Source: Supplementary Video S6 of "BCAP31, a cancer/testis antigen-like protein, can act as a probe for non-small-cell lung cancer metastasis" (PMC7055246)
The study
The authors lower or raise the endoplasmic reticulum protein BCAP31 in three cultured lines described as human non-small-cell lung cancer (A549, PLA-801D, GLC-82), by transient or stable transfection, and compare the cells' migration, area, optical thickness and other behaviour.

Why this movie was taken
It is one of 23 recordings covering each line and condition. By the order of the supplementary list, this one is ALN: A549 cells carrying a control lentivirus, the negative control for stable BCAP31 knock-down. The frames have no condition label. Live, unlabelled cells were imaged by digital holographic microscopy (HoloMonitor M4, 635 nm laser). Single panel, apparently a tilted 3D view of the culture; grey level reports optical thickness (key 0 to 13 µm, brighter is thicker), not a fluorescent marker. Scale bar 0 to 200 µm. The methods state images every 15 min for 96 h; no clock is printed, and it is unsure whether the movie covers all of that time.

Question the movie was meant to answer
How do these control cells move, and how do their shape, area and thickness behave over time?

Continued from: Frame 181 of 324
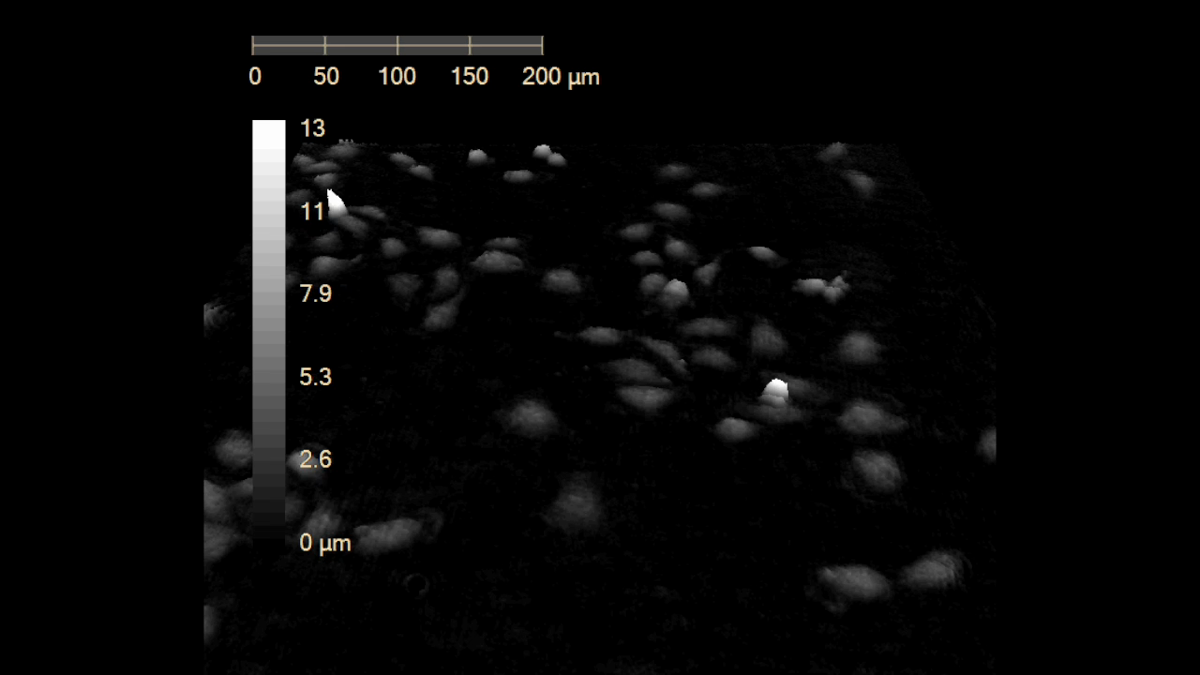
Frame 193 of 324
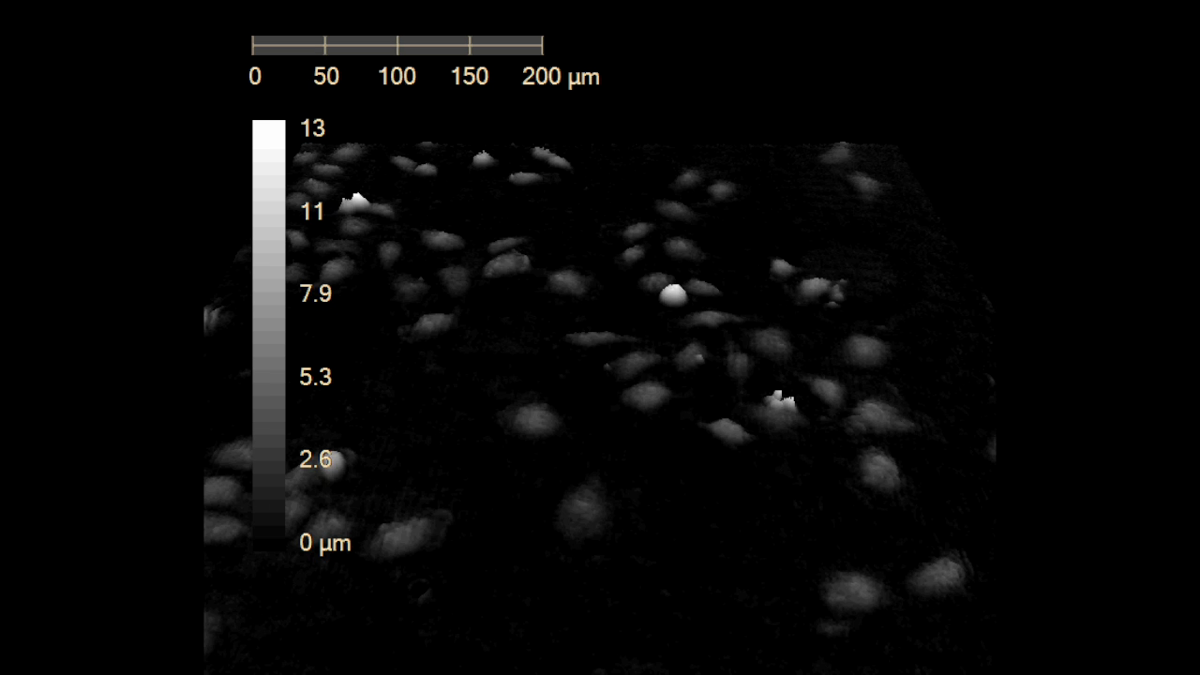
A cell at the front of the rear group is probably entering mitosis: already fairly thick, it stays broad and lobed for a while, then becomes a compact, smooth, much thicker sphere where it stands, as expected when focal adhesions disassemble and the cortex stiffens. No cleavage has followed. The far-edge daughters lose thickness and lengthen, so they are now re-spreading.

The irregular mass right of the rear group resolves unequally: one part becomes a smooth, low cell, while the other remains small, separating lobes. That argues against two healthy daughters; one may be dying, or a single cell may be shedding blebs.

The persistently thick cell also changes, from a dome to a lobed mass and then small jagged peaks on a broad, low base. Fragmentation in apoptosis is possible, though steep edges can distort holographic thickness. The thick left-rear cell broadens without dividing.

In the central group, the long, bowed cell gives way to shorter bodies with wider gaps, again showing easily broken contacts. Two isolated cells in front of it barely travel, whereas the cell that left the far-left group keeps its thin leading lamella and edges farther into the open.

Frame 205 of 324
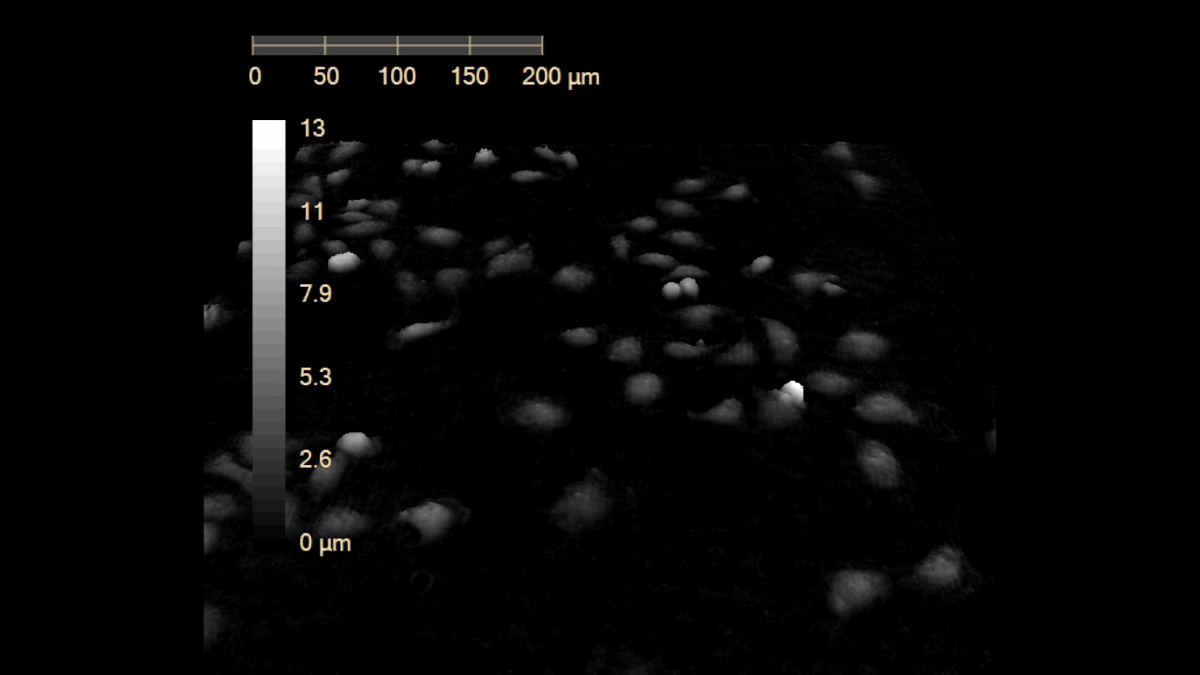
The suspected mitosis at the front of the rear group is confirmed: the smooth sphere divides into two similar, touching spheres. The daughters stay thick while their axis swings slightly, so adhesion rebuilding has barely begun. In the left-rear group a cell newly rounds and thickens; it may be entering mitosis, but it has not cleaved. Another thick dome emerges beside the far-left cells. It carries a thin lamella on its open side, which a mitotic cell normally lacks, so it is probably crawling out rather than dividing. The earlier thick left-rear cell gives way to low, slender bodies, so it spread or divided unseen.

Right of the rear group, the lobed remnant smooths into a small tapered body beside its low, broader partner. This weakens my suggestion that it was dying and makes two unequal daughters with a delayed, blebbing exit more plausible.

The persistently thick cell regains a tall dome with a small lobe beside it, so its jagged peaks were not lasting fragmentation, and perching on the low neighbour remains the better reading. Central-group cells keep changing shape and spacing. Two front cells barely travel, but the ruffling one keeps advancing away from the far-left group.

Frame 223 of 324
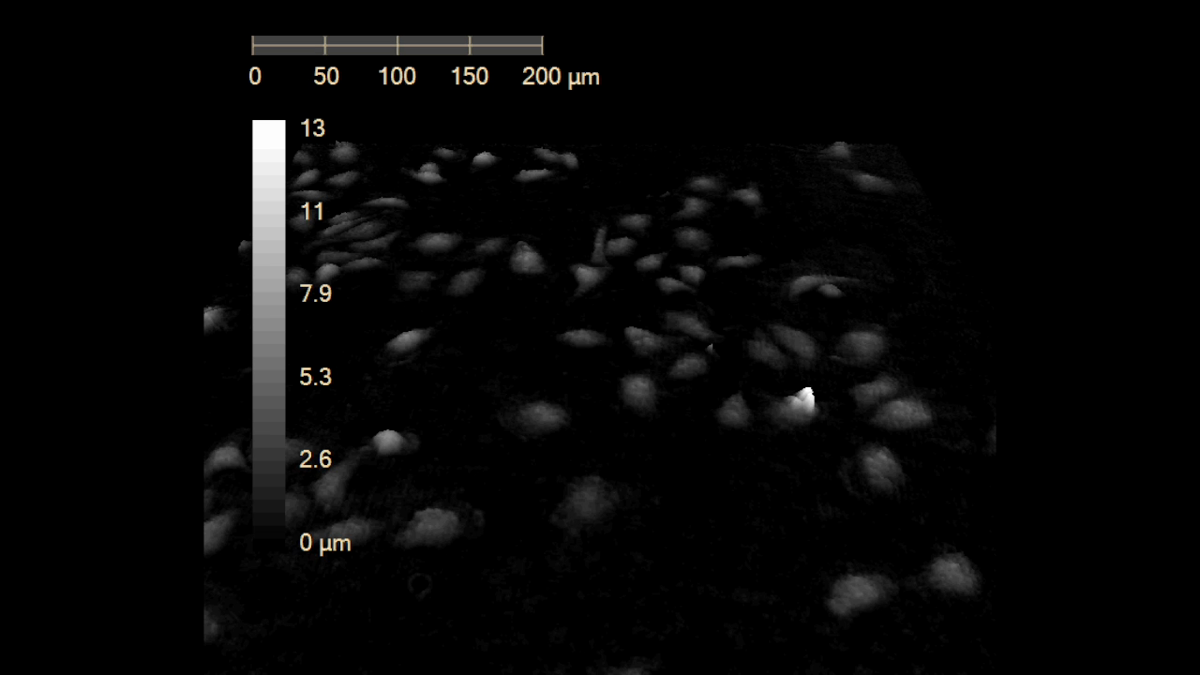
The division cycle is now in its exit phase: newborn daughters rebuild adhesions and rejoin the crawling population. The pair at the front of the rear group re-spreads out of step. One daughter flattens first, curving around its still-spherical sister and drawing out a long tail, then both become low, separate bodies. In the left-rear group, the suspected mitosis is confirmed: the thick cell splits into two touching bodies that move apart, one thinning ahead of the other. Nearby cells pack side by side as slender, roughly parallel bodies.

The thick cell beside the far-left group crawls into open space without dividing. It keeps a thin lamella in front and briefly shows a short tail behind, so it is polarised and gripping the substrate even though its body stays domed. Right of the rear group, the broader partner extends an arched lamella around its small companion. That active spreading argues further against its dying and supports two unequal daughters.

Two central-group cells align along a curved border while others separate, so contacts remain changeable. The persistently thick cell stays tall on its broad base, its peak again jagged; the isolated front cells barely travel in this interval.

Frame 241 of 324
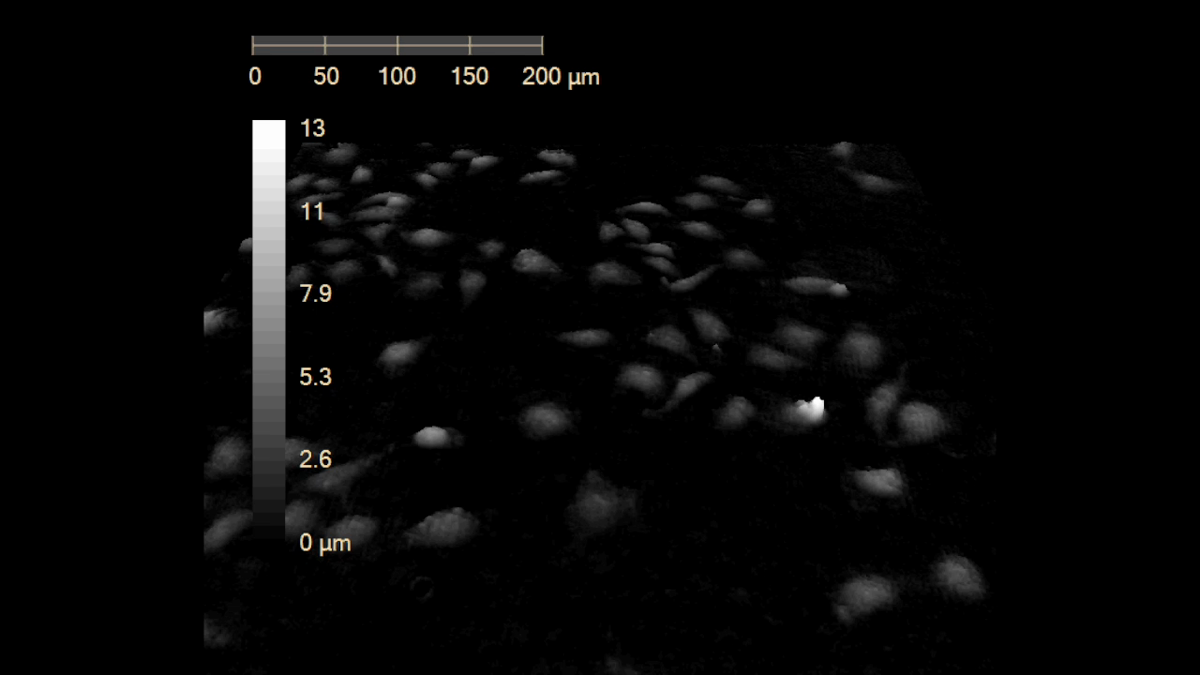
Crawling and contact remodelling now dominate, and I can make out no new cleavage, so most cells are probably in interphase. Protrusions are exploratory: a rear-group cell extends a thin process toward the central group and then withdraws it, while a central-group cell spreads low with long pointed ends and soon shortens and thickens again. Actin-driven extension, then actomyosin retraction where new adhesions fail to hold, would explain this. That cell's neighbour draws out into a tapered spindle. In the left-rear group the parallel packing loosens into shorter, separate bodies.

The domed cell beside the far-left group travels farther into open space, becoming oval but staying thick, with its thin lamella still ahead of it. Its steady direction fits a polarised crawler pulled by a small front, with little need to spread its whole body. A cell behind it stretches a long, fine process in the same direction.

Right of the rear group, the broader partner retracts its arched lamella into a low, straight body, its small companion now at one end. The persistently thick cell keeps its broad base, but its peak divides into uneven points; neither death nor division is established.

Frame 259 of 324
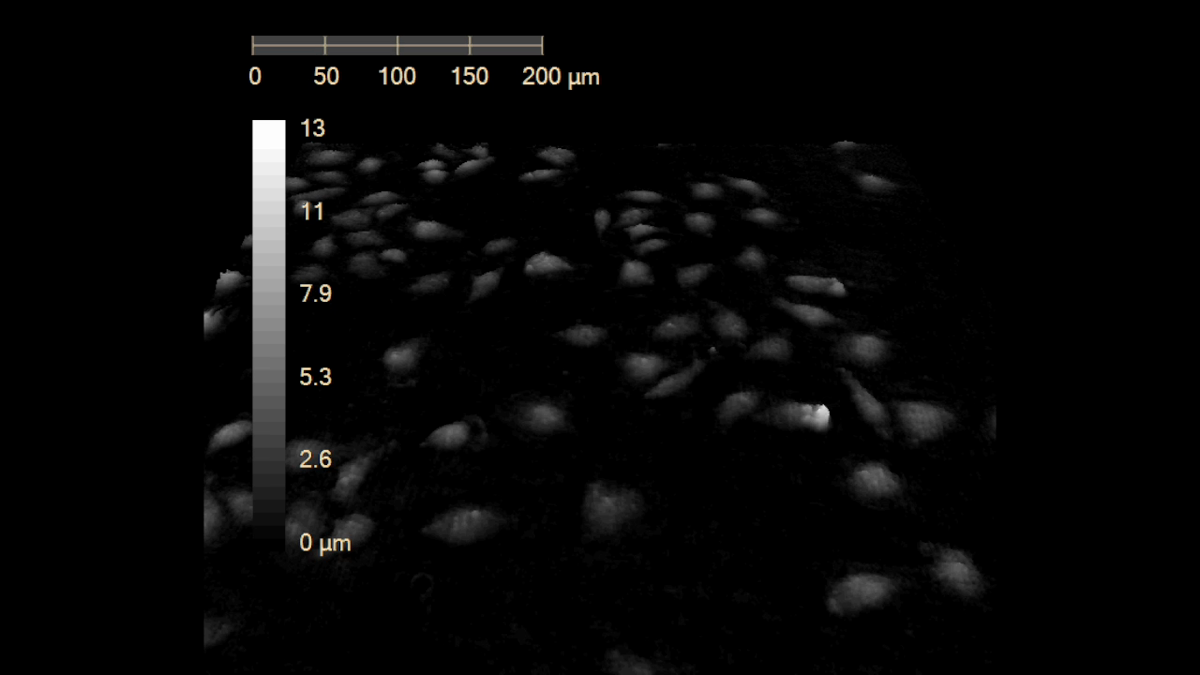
Migration and shape change still dominate. To the right of the central group, two side-by-side cells part: one stretches backward into a tapered, low body while the other stays behind and compacts. Near the right edge, a broad cell narrows into a long spindle and pulls away from its rounded neighbour. Polarised actin protrusion with actomyosin contraction at weak contacts probably drives both.

The travelling domed cell slows while its front changes. It tapers at the rear, briefly rounds, then spreads into a thinner, tapered body, and its thin leading lamella curls into a ring-like rim. A lamella that lifts and folds back as a ruffle would look like this, and it would pull less effectively on the substrate. The broad front cell extends a narrow process and withdraws it, so cells that barely travel still probe.

The persistently thick cell's uneven points give way to a blunt, lobed end on a longer low base, without dividing or dispersing, so perching on a living neighbour remains plausible. A cell at the far-left edge appears thick late, perhaps rounding or arriving. I see no clear cleavage.

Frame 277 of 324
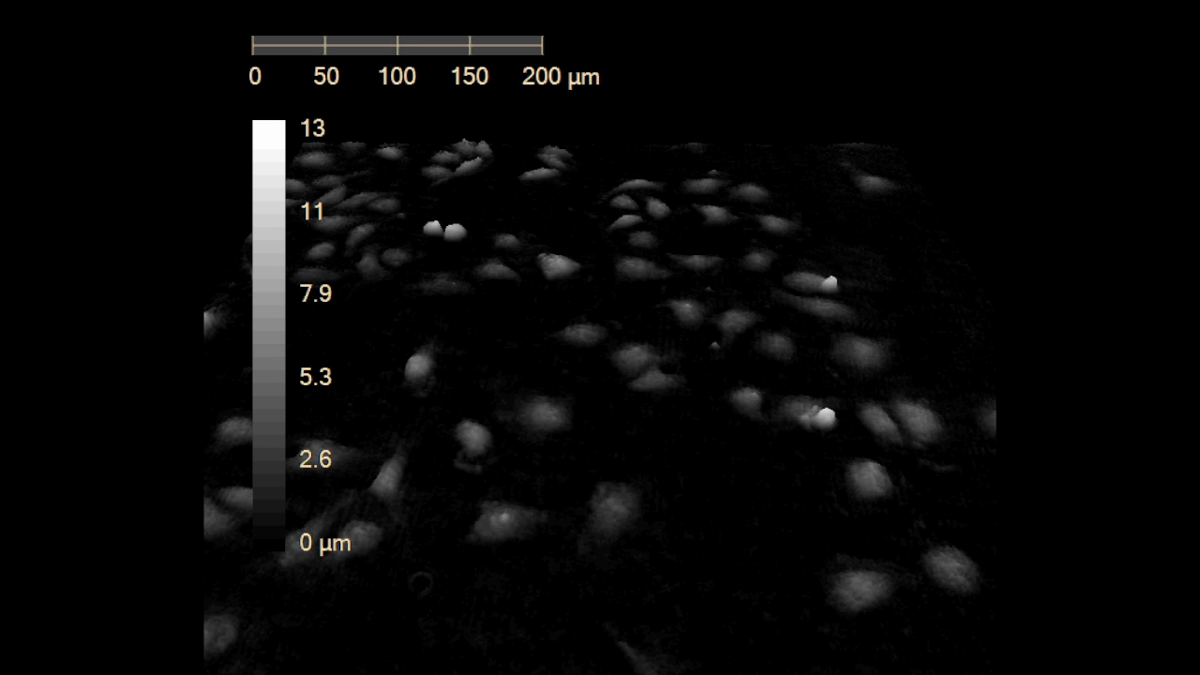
Division resumes in the left-rear group: a low, elongated cell rounds into a compact, very thick sphere and then splits into two similar, touching spheres. Mitotic loss of focal adhesions, cortical stiffening and then an actomyosin ring would explain this. The daughters have not yet re-spread.

Elsewhere migration continues. The travelling domed cell compacts again and nearly stops, while its lamella swings from its side round to the face nearest the viewer. Its front is therefore turning, which suggests it is choosing a new direction. The front cell that left the far-left group advances again, toward its neighbour. Nearby, a spindle contracts toward one end, leaving a thin tail.

Near the right edge, the departing spindle shortens and lies against its neighbour again, so that separation was reversible. The persistently thick cell becomes a small smooth dome with a lobe beside a distinct low cell, again favouring perching, though a large bleb is possible. The thick far-left cell turns jagged, then is lost near the key, its fate unresolved.

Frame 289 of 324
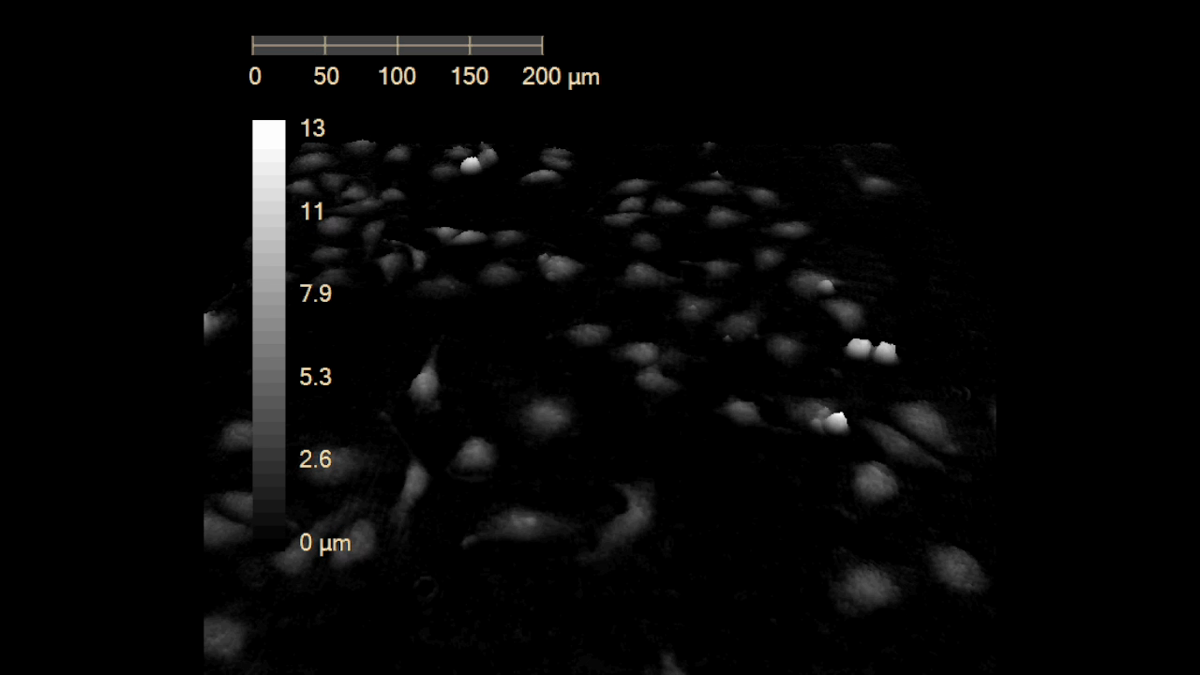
A full division unfolds to the right of the central group, in a cell that gave no earlier sign of it. This broad, low cell becomes a smooth, very thick dome where it stands, then splits into two similar, touching spheres. Rounding and cleavage each fall between successive distinct images. Mitotic adhesion loss and cortical stiffening, then a contractile ring, presumably drive this; neither daughter has re-spread.

The left-rear daughters do re-spread, one flattening before its sister, so both are now low and side by side. Behind them, a cell in the far cluster becomes thick late, perhaps entering mitosis.

The front cells polarise: one draws out a long process, its neighbour bends into a narrow crescent, and the spindle near the travelling cell shifts forward, trailing a thin tail. The travelling cell broadens and its ring shrinks to a rim against the body, which supports a ruffling lamella. The persistently thick cell keeps its dome beside the low cell, still without dividing.

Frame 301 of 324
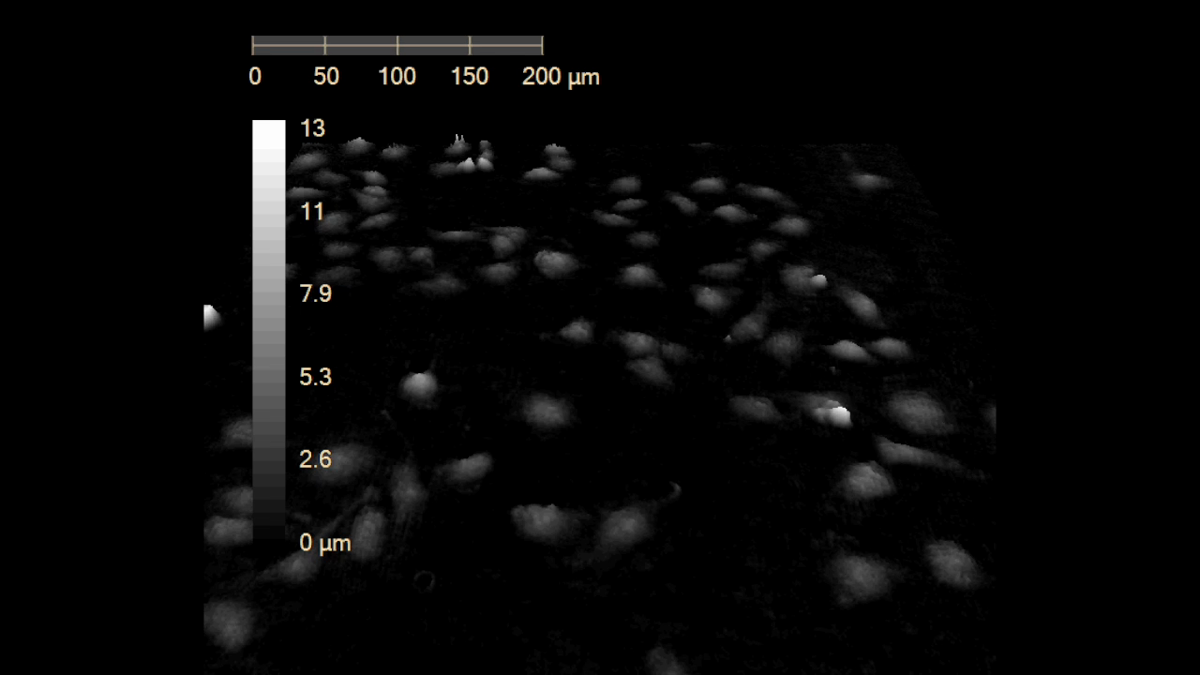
The newest daughters, right of the central group, leave mitosis almost in step, unlike several earlier pairs. Both sink from thick spheres to low, tapered bodies, first joined by a narrow neck, probably the cytokinetic bridge, then apparently separate. Cortical relaxation and renewed integrin adhesion would explain this.

In the far cluster, the late-thickening cell gives way to two small, thick bodies side by side, so it probably divided, though distance and crowding limit certainty. A cell clipped at the left edge thickens sharply, perhaps rounding for mitosis.

The front cells reverse their polarity. One withdraws its long process and becomes compact, while the crescent broadens to an oval with a thin, curled tail, probably a retracting rear. The spindle behind them loses its tail and becomes a dome; this may be contraction or early mitotic rounding. The travelling cell lengthens and thins, and its rim is no longer distinct, as expected of a transient ruffle. The persistently thick cell is again lobed, without spreading or dividing.

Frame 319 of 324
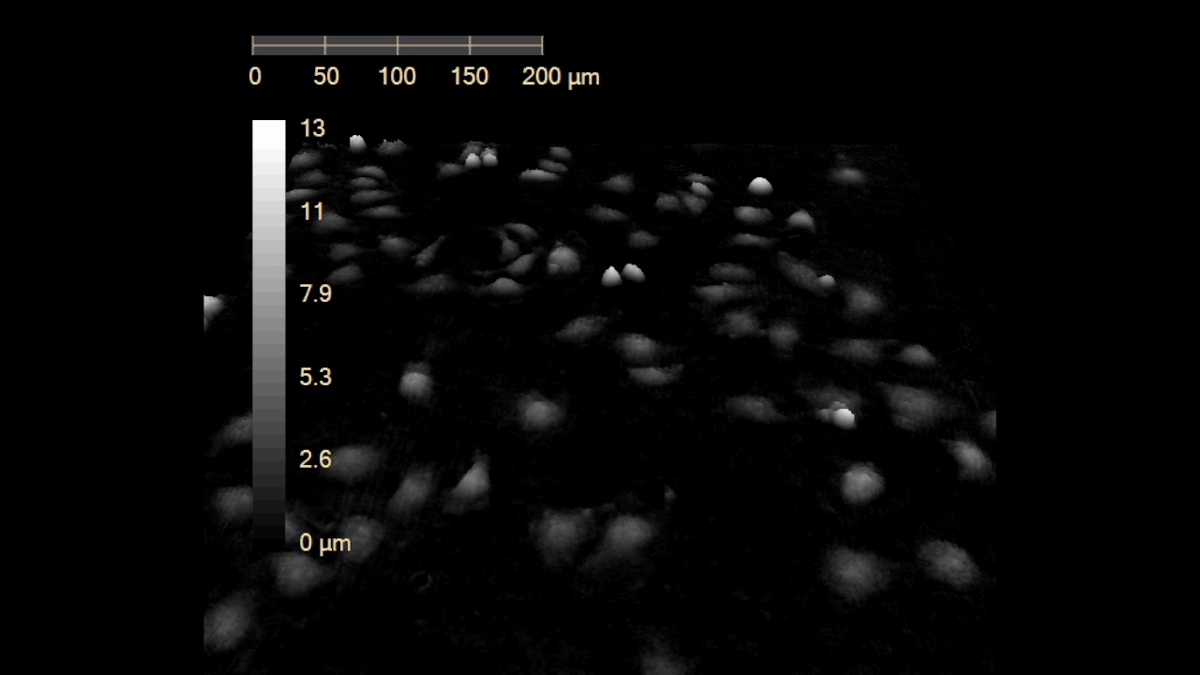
Division picks up again behind the central group, where two isolated, low cells go through mitosis. One rounds into a thick dome, splits into two touching spheres, and its daughters have already lost thickness. The second starts later: it domes where it stands, then splits into two thick bodies that already sit slightly apart and have not re-spread. As the first pair flattens, the cell to its right thickens into a smooth dome, probably entering mitosis.

The previous daughters, right of the central group, flatten further and move apart, completing their return to interphase shape. The clipped left-edge cell lowers with no division in view, so mitosis remains unproven.

Cells in the left-rear group curve around a rounded open space, another sign of mobile contacts. The two front cells broaden side by side as the curled tail shrinks, consistent with rear retraction. The spindle near the right edge shortens and leaves its neighbour, while the persistently thick cell stays lobed, neither spreading nor dividing.

